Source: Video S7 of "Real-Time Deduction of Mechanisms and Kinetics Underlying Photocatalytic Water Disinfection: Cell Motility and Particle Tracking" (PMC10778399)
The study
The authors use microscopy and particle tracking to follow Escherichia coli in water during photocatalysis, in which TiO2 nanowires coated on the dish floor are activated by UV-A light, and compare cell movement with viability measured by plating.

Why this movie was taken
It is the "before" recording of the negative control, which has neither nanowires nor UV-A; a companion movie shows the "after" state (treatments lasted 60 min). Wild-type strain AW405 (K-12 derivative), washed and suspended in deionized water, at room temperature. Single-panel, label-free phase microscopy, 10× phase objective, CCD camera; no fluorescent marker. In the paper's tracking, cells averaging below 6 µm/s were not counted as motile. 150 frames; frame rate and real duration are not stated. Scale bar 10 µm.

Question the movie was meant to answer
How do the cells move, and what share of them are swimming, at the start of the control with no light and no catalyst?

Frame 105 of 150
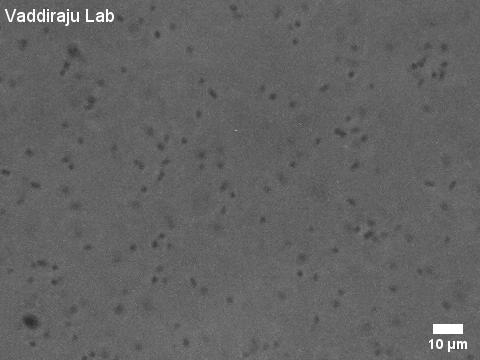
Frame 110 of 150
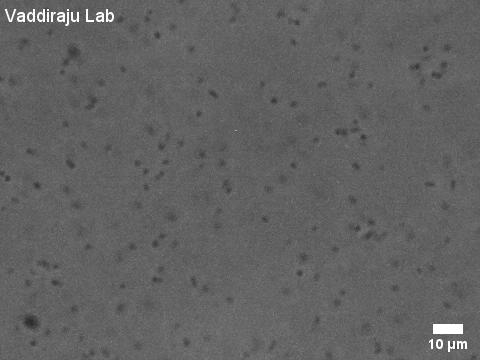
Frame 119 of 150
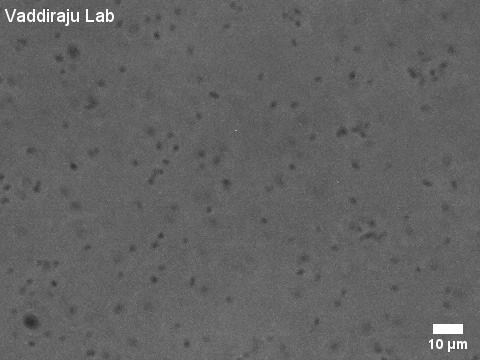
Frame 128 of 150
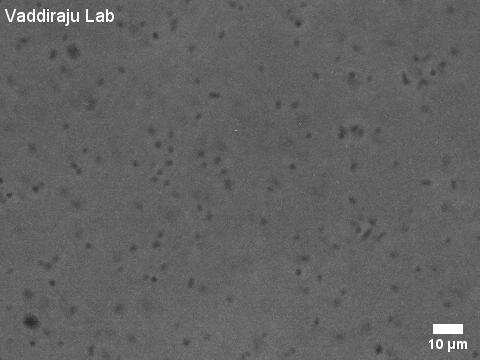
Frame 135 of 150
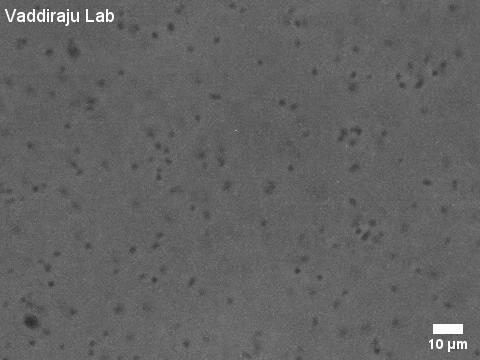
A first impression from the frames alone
The climber leaves one encounter on a changed heading, so this crossing may have been a real interaction. The notes call this meeting a straight pass, but positions estimated by eye suggest otherwise. From about frame 77 to 110 the climber travels up-left at roughly 45 degrees; after the overlap (frames 124-150) it travels almost straight up, about 10-20 degrees left of vertical. The still neighbour also appears about 1 µm away from its pre-encounter position. The earlier overlap with a neighbour near frame 71 produced no comparable turn. A deflection plus a displaced partner fits steric or hydrodynamic scattering at similar depth. A small-angle tumble hidden by the overlap is the main alternative. It matters because encounters could be the main cause of reorientation in a suspension this dense.

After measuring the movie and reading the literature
A swimmer turned while crossing another cell
In one event out of one examined by hand, a swimming bacterium turned by about 30 degrees as it passed over a nearly still cell that shifted about 1 micrometre, but 51 other close passes in four movies show no extra turning or shifting, so chance is the likelier cause.

The tests that the interaction claim needs came out against it. In four movies, 51 automatically detected close passes of a swimmer by a slow cell included 4 turns of 25° or more (7.8%), against 8.5% for swimmers with no tracked cell nearby. Slow cells stepped more than 3.5 px in 5 of 47 passes (10.6%), against about 14% when no swimmer was near. Turn and step together occurred in 0 of 47. Whether the two cells shared a depth, and whether the swimmer tumbled, could not be tested.

What is seen is one event, and the first reader described it well. A swimmer rising through the centre of this control movie travels about 45° left of vertical until frame 110 and about 15-20° afterwards, a turn of 27-31° with standard windows. A sharp turn near frame 112 fits better than steady curving. The blurred, nearly still cell it crosses shifts about 1.25 µm and stays there. Synthetic crossings show that overlap alone produces no more than 2.4° or 0.25 px, and stable spot widths argue against a swap of identities.

Such a turn needs no partner. Published tumbles average about 57-68° with wide spread. In this movie 11 of 36 isolated swimmers turned by 25° or more, and this swimmer itself swung about 24° near frames 55-60 with no detected cell within about 4 µm, yet hardly turned at two other crossings. A step as large as the still cell's occurs in about 7-16% of windows, depending on the set of cells.

The geometry also argues against simple in-plane bouncing: the partner lay ahead and to the right, the swimmer turned to that side, the partner went the same way and slightly backward, and the images superposed, which suggests different depths (inference).

Two points favour a real interaction. Within this movie alone encounters turn more (median 16.5° for 7, against 8.4°, p 0.03; p 0.009 with this event added), and the turn and the shift coincide. But the numbers are small, the event was chosen afterwards, and the tracker missed this event, so recall is incomplete.

The source paper discusses turns after nanowire collisions; the parts read and Figures 1 and 4 contain nothing on cell-cell encounters. Displacement of passive particles by swimmers is known. A chance reorientation is most likely (about 70-75%), a pair interaction about 20-25%. The idea that encounters are the main cause of reorientation is not supported in these four movies.

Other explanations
(1) Real pair interaction (hydrodynamic, or steric in depth), about 20-25%. For: timing, lasting partner shift, within-movie median. Against: 0 of 47 joint events and no pooled excess of turns or steps. Geometry does not fit simple in-plane bouncing: at frame 110 the still cell lay 6.4 px ahead and 2.4 px right of the heading; the swimmer turned to that side, and the still cell also went 3.4 px right and 1.5 px backward. The images superpose (frames 113-119), and different blur suggests different depths (inference). (2) Gradual wall-induced curving, about 5%: arc fits worse; isolated swimmers have only a +3.4° clockwise bias, though the heading keeps drifting clockwise to 7-9° by the end. (3) Fit or identity artefact, under 3%.

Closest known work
Nearest opened: PMC8291660, E. coli tumbles turn cells by about 57-68° on average with wide spread (e.g. 57±37°), so a 30° turn is ordinary; it does not treat encounters. PMC11509676 (opened): Serratia marcescens collisions make passive colloids jump; same kind of partner displacement, but colloids at an air-water interface. PMC4992151 (opened): algae displace micron particles in rare close encounters; different organism. PMC3131322, recalled as E. coli cell-cell scattering, could not be opened: a lead only. Left as new: nothing beyond one unexplained event.

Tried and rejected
Tests the claim needs: (a) is the turn real: run, yes. (b) More turning at encounters: run, no over 4 movies. (c) More partner displacement at encounters: run, no. (d) Turn and step together in other encounters: run, 0 of 47. (e) Shared depth/defocus split: not run, too few events and no depth calibration. (f) Tumble vs push: cannot be run, flagella not visible. Limits: the automatic list missed this very event at 4.5 px because the tracker merges it, so its recall is incomplete; widening the radius to 6 px in this movie gave 11 encounters, 1 turn >=25°, 0 joint events, and still missed it, after which the script crashed before the other movies. A check gave no output and was rewritten; the permutation that crashed in a check was rerun in a check with this event entered at 35°, slightly above the 27-31° later measured. A sliding-window test had suggested more turning for neighbours <8 px in this movie (P(>=30°) 0.155 vs 0.031), but its windows overlap, come from 14 tracks and include this swimmer. My first report quoted only 6.6% for the still-cell step (long tracks) and left out the 15.6% (>3.5 px, all slow tracks); it also gave too small a joint chance. Frame rate is not stated: about 30 fps and 11 µm/s are inferences from Brownian motion.

